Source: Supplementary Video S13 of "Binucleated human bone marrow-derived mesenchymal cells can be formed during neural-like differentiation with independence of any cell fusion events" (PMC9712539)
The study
The authors put mesenchymal stromal cells from the bone marrow of healthy adult volunteers (passage 3-4) into a neural induction medium (retinoic acid, dibutyryl cAMP, BDNF, GDNF, IGF-1) and follow the shape of the cells and their nuclei live.

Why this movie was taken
It is one of several close-ups following the nucleus of individual cells in induction medium. Cells were electroporated with histone H2B-GFP one day before neural differentiation, so green reports chromatin in the nuclei of transfected cells; not every cell is labelled. Green is overlaid on a grey transmitted-light (phase-contrast) image, in a single panel. A white arrow in the first frame points to a green-labelled cell. Cells were grown in gridded imaging dishes (Ibidi Grid-500); the bright straight lines are probably that grid, though the paper does not label them. Widefield microscope, one image every 30 min, within the first 71 h after adding induction medium. No clock or scale bar is seen in the frames supplied.

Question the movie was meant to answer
What shape does the labelled nucleus have, and where does it lie within the cell, over time and if the cell moves?

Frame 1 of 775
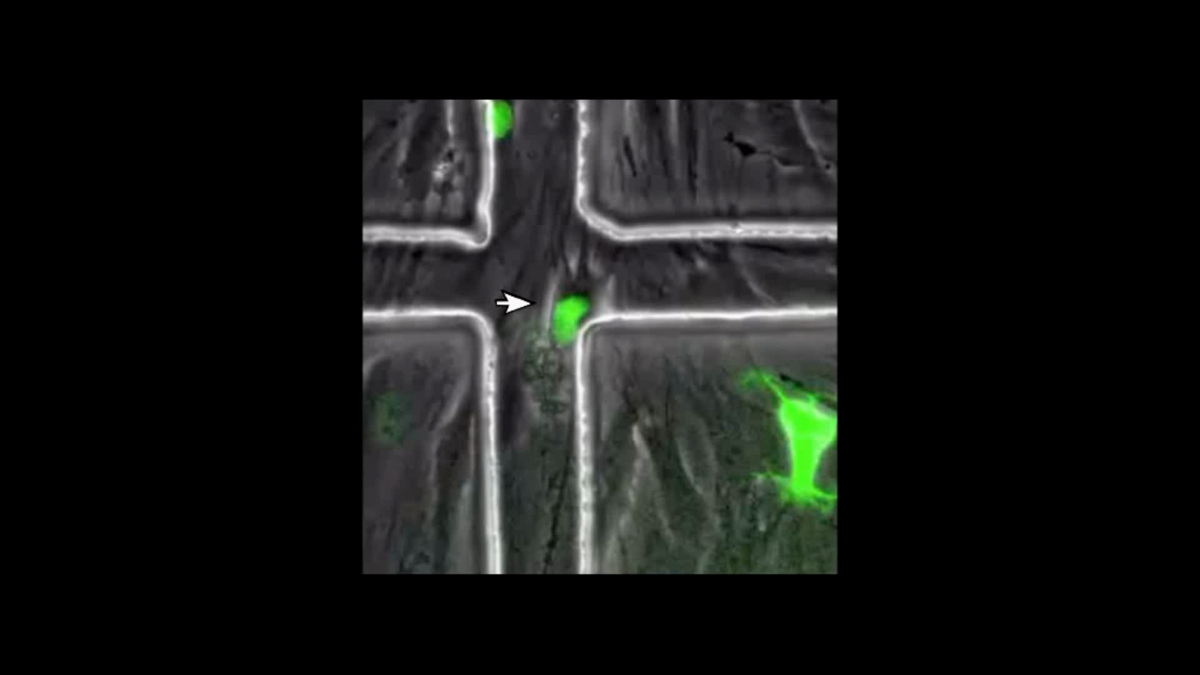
These are adult human bone-marrow stromal cells: flat, adherent, spindle-shaped cells whose actin stress fibres and adhesions spread them over the dish. Actin, microtubules and intermediate filaments, coupled to the nuclear envelope through LINC complexes, help set where the nucleus sits, while lamins and chromatin resist its deformation. The induction medium combines retinoic acid, a cAMP analogue and growth factors. In cord-blood stromal cells, media that raise cAMP give neurite-like shapes within hours (PMC2827567), and harsher chemical induction of marrow cells gives them by cytoplasmic retraction (PMC2667250), so shape alone does not prove neural fate. H2B-GFP sits in nucleosomes, so here it shows whether the nucleus deforms or shifts as the cell remodels or moves.

At the start, most cells still form a crowded, elongated, largely unlabelled stromal layer. The arrowed cell's nucleus is a compact, single ovoid with a shallow notch, lying where two grid lines meet. Bright edges flank it, suggesting a thicker or partly retracted cell body. A cluster of rounded vesicles or debris lies just beside it; whether it belongs to this cell or to a neighbour cannot be told. The cell's outline is unclear, so whether the nucleus is central or off-centre cannot yet be judged. One neighbour has GFP throughout its contracted body and branched processes, probably from excess H2B-GFP outside chromatin, which hides its nucleus but reveals that cell's shape.

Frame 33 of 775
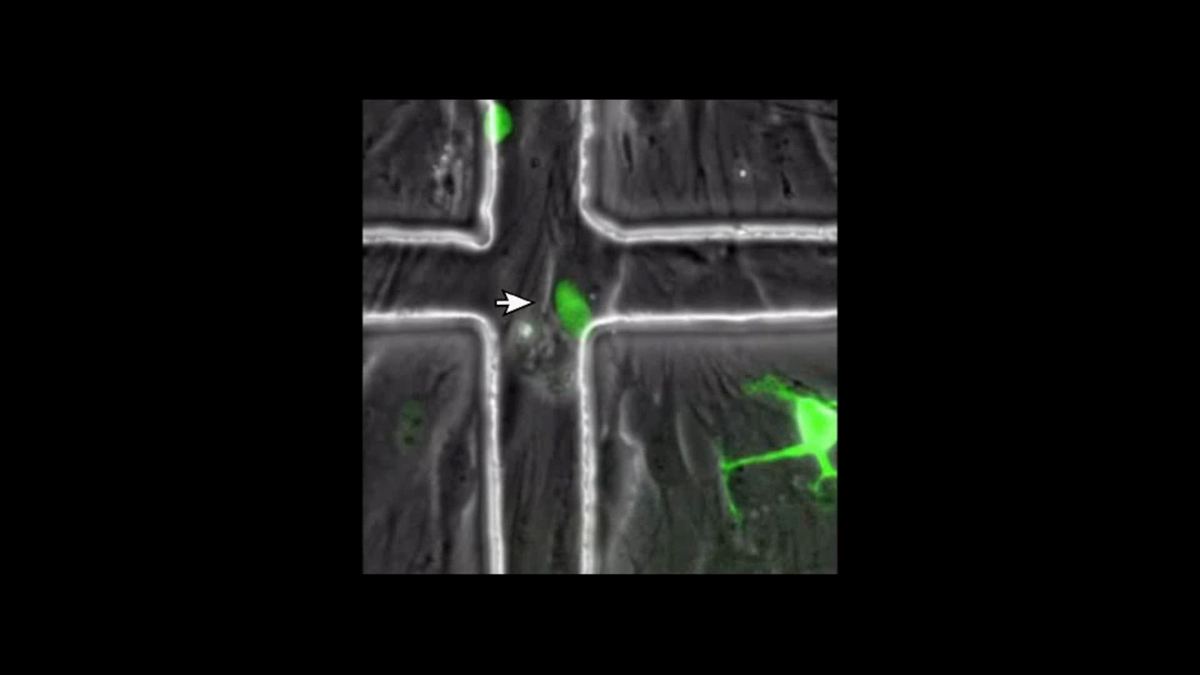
The arrowed cell's nucleus reshapes without dividing. Its notch first deepens, making it almost crescent-shaped, then disappears as the nucleus becomes a smooth, longer oval with a changed tilt. Such reversible indentation suggests a change in local cytoskeletal load or pressure from crowded cytoplasm, though rotation could also hide the notch. H2B-GFP looks about a fifth dimmer while the nuclear outline grows by roughly a tenth, and the bright edges flanking the nucleus thin out; the cell may be flattening locally, but a focus change could contribute. The nucleus moves little and the vesicles beside it rearrange, so its position within the still unclear cell outline remains unsettled.

The brightly filled neighbour remodels more. Its broad trunk narrows early, leaving a compact body with thin processes. One then reaches beyond its old footprint and branches along an adjacent cell, so retraction alone cannot explain it; probably actin-driven protrusion at the tip, with microtubules supporting the shaft, contributes. Each 30-min image lasts eight frames here, so all this takes about two hours, fast enough for cytoskeletal remodelling without a completed change of fate.

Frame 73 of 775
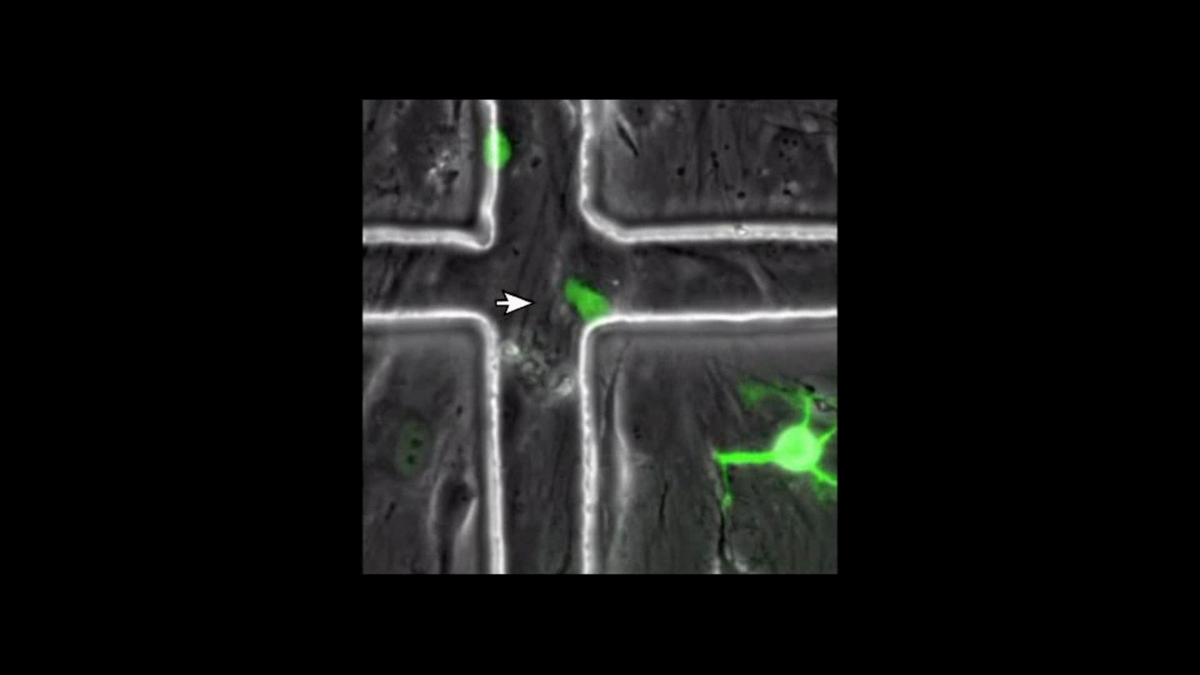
The arrowed nucleus moves away from the vesicle cluster and deforms again, mostly late in this roughly 2.5-hour interval. It keeps its smooth oval while tilting, then becomes a smaller, waisted wedge, narrow at one end and broad at the grid corner. Uneven cytoskeletal forces or squeezing against the grid relief could do this; rotation could also shrink its outline. It remains one nucleus. The vesicles drift the opposite way, so they need not share its cytoplasm. Its position within the cell stays unresolved.

The brightly filled neighbour moves its body toward the anchored elbow of its long process, which shortens and thickens, as if contraction pulls cytoplasm inward. A short side branch at the elbow comes and goes, and the distal branch retracts, later bearing a bead. As the rounding body departs, a thin stalk links it to the lagging upper patch, so this process forms partly by being left behind rather than by outgrowth alone. A second labelled nucleus advances along its grid line without obvious deformation.

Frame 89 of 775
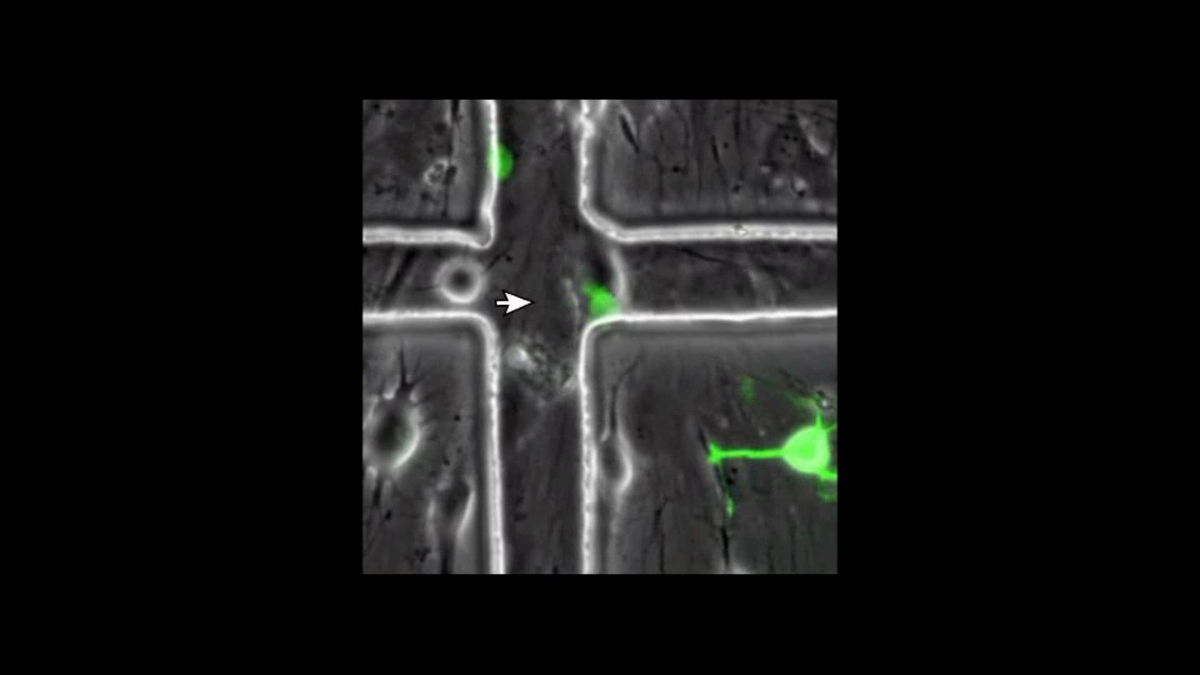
Several cells now lose their spread shape within about an hour, consistent with contraction plus adhesion loss, which the medium's cAMP analogue may promote; in other cells, partial adhesion loss itself triggers cortical actomyosin that completes rounding and leaves retraction fibres (PMC10165398). The weakly labelled cell, whose nucleus had shown two H2B-free nucleoli, first darkens, then pulls into a thick body with tapering retraction fibres. A slender cell along the grid gathers into a teardrop. Another becomes a haloed sphere with fine fibres; mitotic rounding could look the same.

The arrowed cell joins in. A bright patch beside its nucleus grows into a curved edge across the lane, so the cell body is probably thickening and retracting. Its nucleus narrows to a stubby lobe on a broad base and shifts toward that edge, hinting at an off-centre position, though its other borders remain unclear.

The brightly filled neighbour's body moves farther away. Its elbow slips inward, then regains its reach; the process thins and lengthens, suggesting stretching by the departing body plus re-extension, while the upper patch mostly withdraws.

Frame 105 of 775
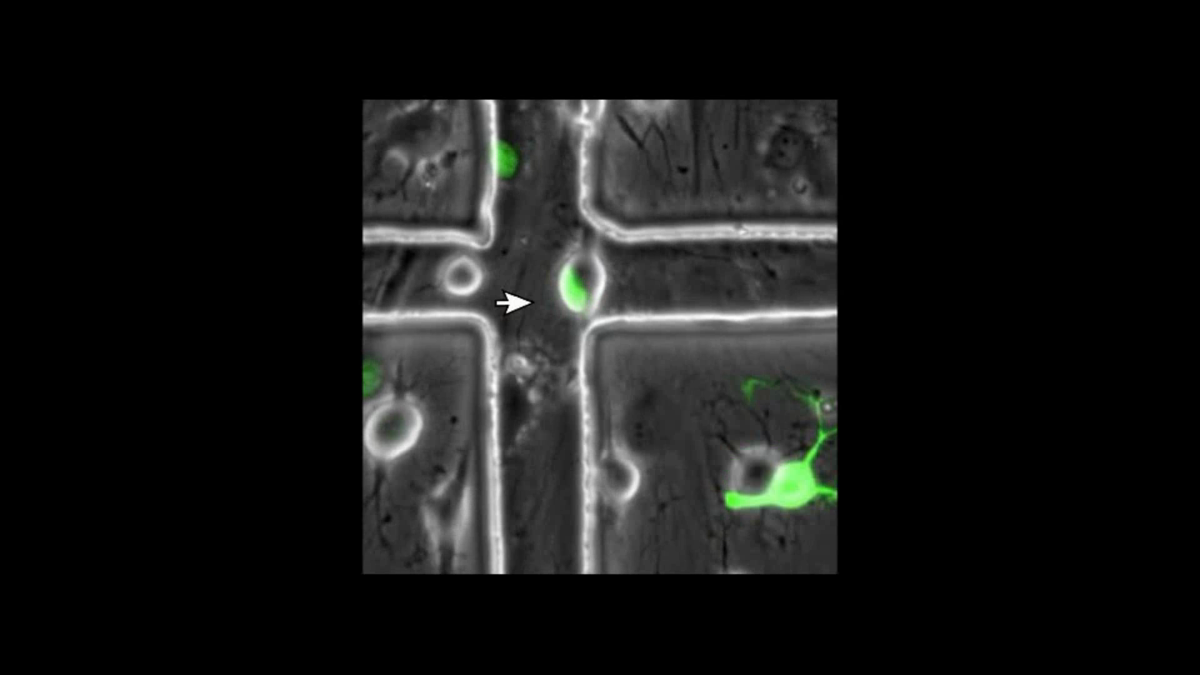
The arrowed cell completes its retraction, which at last settles where its nucleus lies. Over about an hour, its body pulls away from the grid corner into a small, haloed oval, and the nucleus changes from a wedge into an elongated, roughly half-moon shape pressed against one border. That border lies opposite the advancing edge, which corrects my earlier reading: the nucleus is clearly off-centre, but on the other side. Collapsing cytoplasm probably pushes it there, although cytoskeletal pulling or rotation of the cell could contribute.

The weakly labelled cell and the teardrop cell also round up, leaving fine retraction fibres. Faint GFP stays inside the former; a brighter, smooth nucleus that slides into view at the field's edge beside it belongs to another cell. The earlier sphere persists without dividing, which makes ordinary mitosis less likely.

The brightly filled neighbour changes late and abruptly. An unlabelled cell beneath its process rounds up, while the filled body moves toward it and the process becomes a short, blunt stump. The rounding cell may have dragged or released the process's attachment. Elsewhere, a thin branched stalk keeps its link to the upper patch.

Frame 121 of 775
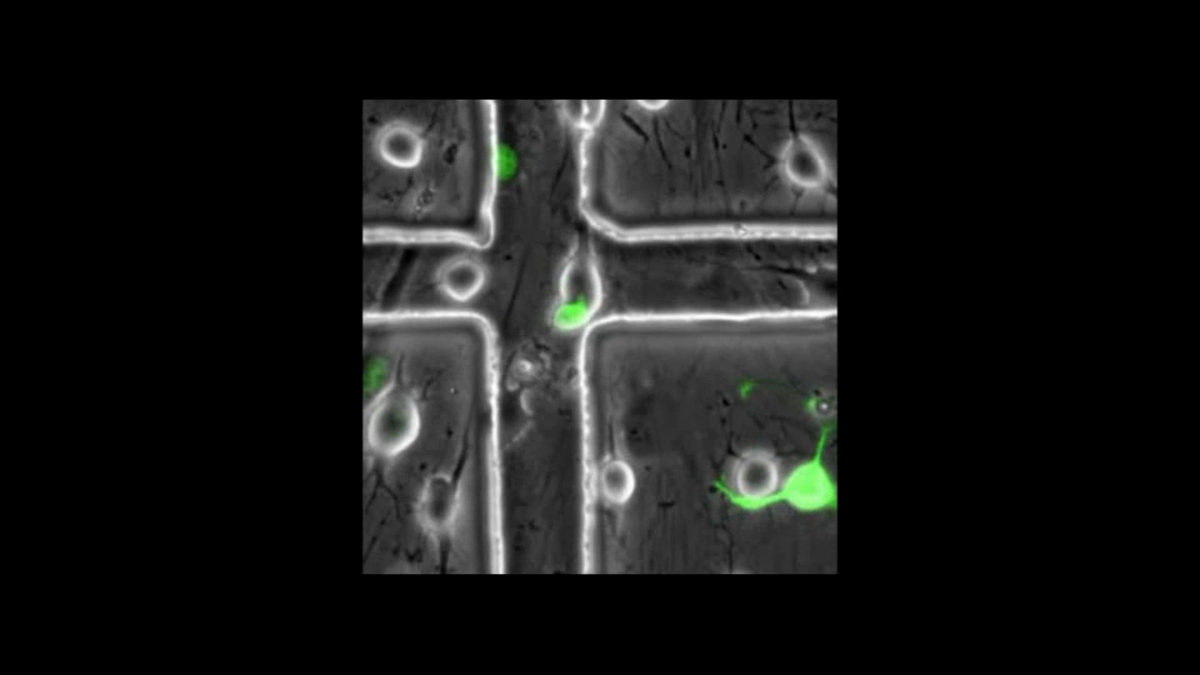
The arrowed cell's nucleus travels around the edge of its retracted body, then bulges from one end. Over about an hour it moves from one side to the pole nearest the lower grid corner, first as a half-moon inside the rounded cell, then as a compact lobe jutting beyond the main body, with a small point facing inward. Fine fibres keep anchoring the opposite pole, so whole-cell rotation is a less likely explanation than the nucleus moving within the cell; faster imaging of the same cell type found such nuclear movement in cells whose projections stay put, raising protrusions at the surface (PMC10848534). The body then lengthens along that axis; actomyosin squeezing or microtubule motors probably displace the nucleus, and the chromatin remains one mass. The second labelled nucleus, in a cell not visibly rounded, stays smooth where the grid line does not hide it, consistent with deformation linked to retraction.

More stromal cells round up, two in the upper fields, one still tethered by branching fibres. The brightly filled neighbour's body moves off, stretching its stump into a thin process with a forked tip, while its link to the upper patch thins almost to breaking.

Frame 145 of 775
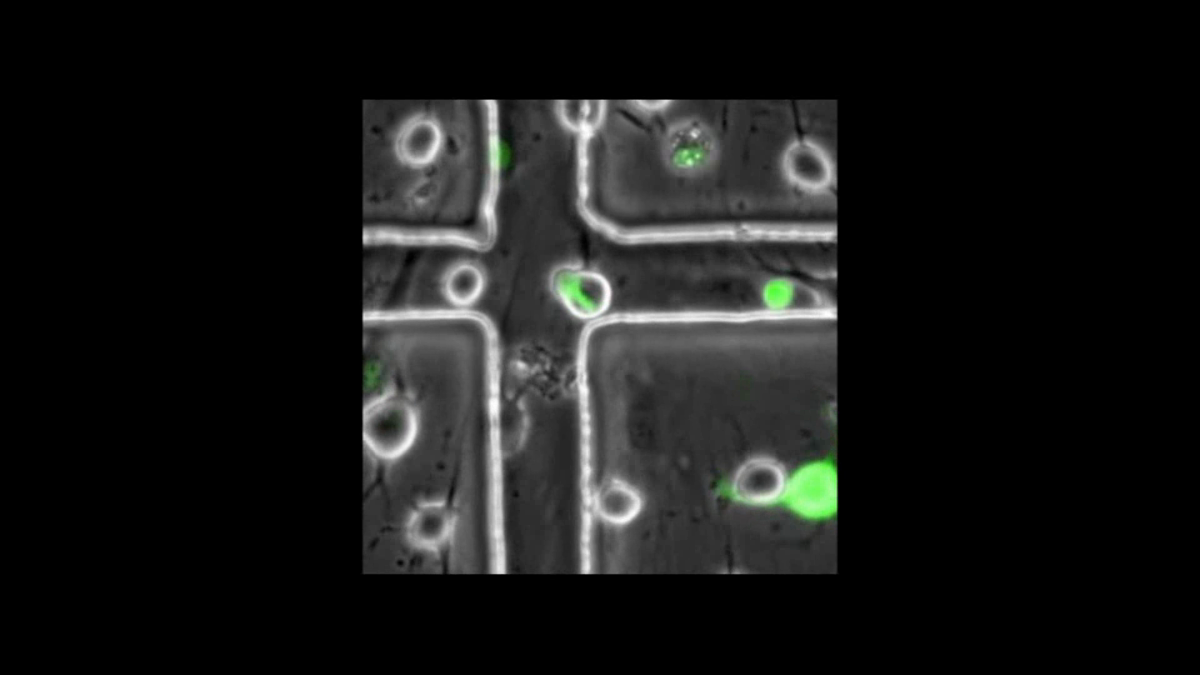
The arrowed cell draws in its tapered end, and its nucleus is displaced again. Over about 1.5 hours the body shortens into a compact, haloed form, still tethered at its upper end. The nucleus is first drawn back from a protruding lobe to a broad cap inside the lower pole, then swings to the side as a crescent, and finally stretches into a slanted band reaching into a small side lobe. The upper fibre holds its place meanwhile, so the nucleus probably travels inside the cell rather than being carried by rotation. Cortical tension and cytoplasmic flow probably squeeze this single chromatin mass and let it push out the side lobe.

The filled neighbour rounds up and its process largely withdraws; a focus shift exaggerates the fading of its thin extensions.

Two labelled bodies appear within one acquisition interval, too abruptly for crawling, so they probably detached elsewhere and drifted in. One is smooth and round; the other is granular with punctate GFP, suggesting a dying cell, so some of the rounding around it may reflect stress rather than differentiation.

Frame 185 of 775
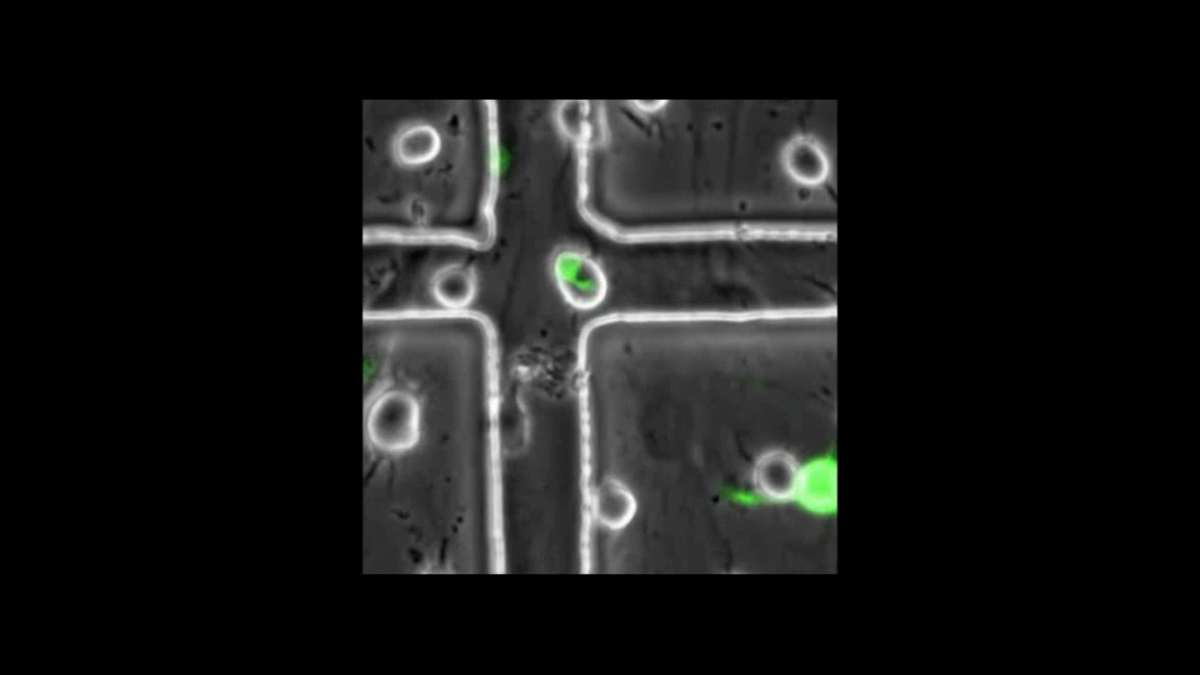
The arrowed cell's nucleus is squeezed into two unequal lobes, then partly regathers. Over roughly 2.5 hours, one chromatin lobe occupies the side bulge while a smaller one stays in the main body. The bridge between them first narrows to a waist, then the inner part thins to a bar, as if the nucleus were threaded through the cell's neck. The bulge then merges into a smooth oval body, leaving most chromatin at one pole with a tail trailing inward. Cortical contraction and cytoplasmic flow probably drive this. The persistent connection argues against division, and the nucleus stays off-centre although the cell barely travels.

The filled neighbour's body shifts out and back while its far tip stays anchored beyond the unlabelled round cell, later brightening and lengthening. A spiky rounded cell at the lower left smooths and moves out of view, leaving residue.

Both newly arrived bodies are gone, and a larger labelled one appears briefly without a phase halo, so these were probably drifting, detached cells.

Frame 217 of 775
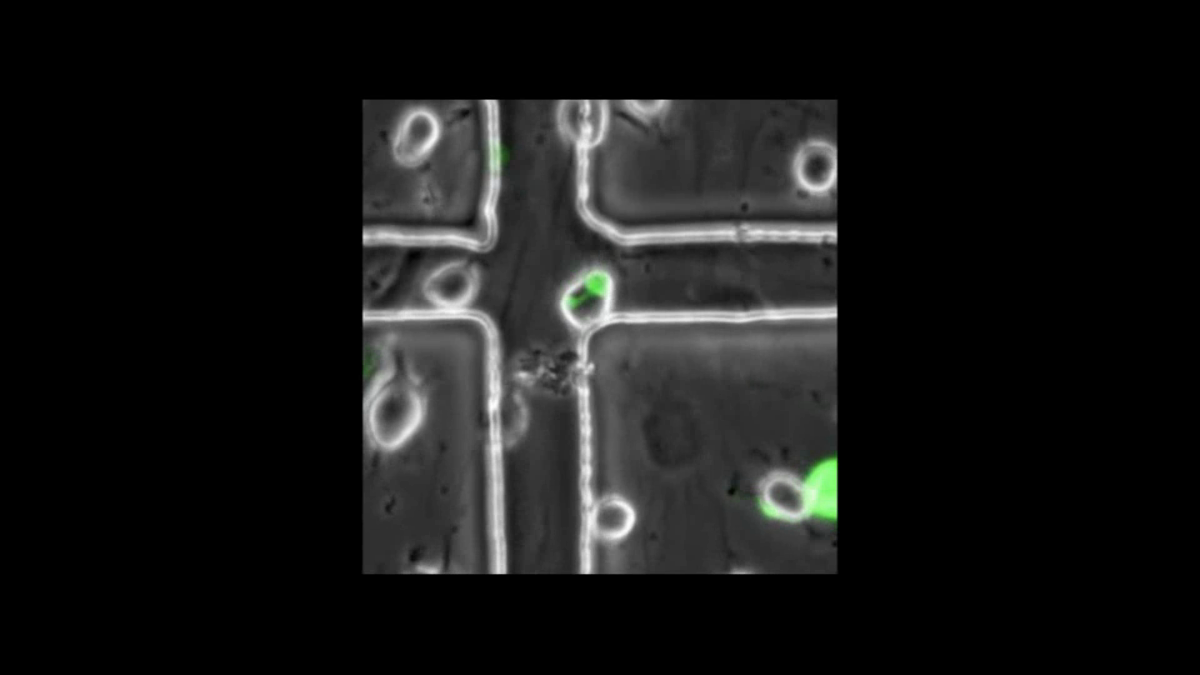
The arrowed cell's nucleus-bearing pole swings clockwise, and the cell's long axis turns with it. Over roughly two hours most chromatin stays in a lobe against that pole. Its thin tail first reaches almost to the opposite border, then shortens, and ends as a bar across the body. The upper tether is out of sight for most of this time, so a loosely held, rounded cell may simply have turned; but the lobe itself makes the bulge that sets the long axis, so a nucleus travelling inside the cell would turn the outline too. Late and quickly, the cell shifts to the lower grid corner and becomes rounder, while the lobe looks more compact, though a focus change sharpens it. The nucleus therefore stays off-centre and connected as the cell moves.

The filled neighbour's far tip withdraws, leaving cytoplasm curved around the unlabelled round cell; it briefly re-extends, then retracts again, suggesting weak adhesion.

Two rounded stromal cells, one in the lane and one at lower left, draw out tapered ends, so rounding need not mean death; they are probably repolarising through renewed actin protrusion.

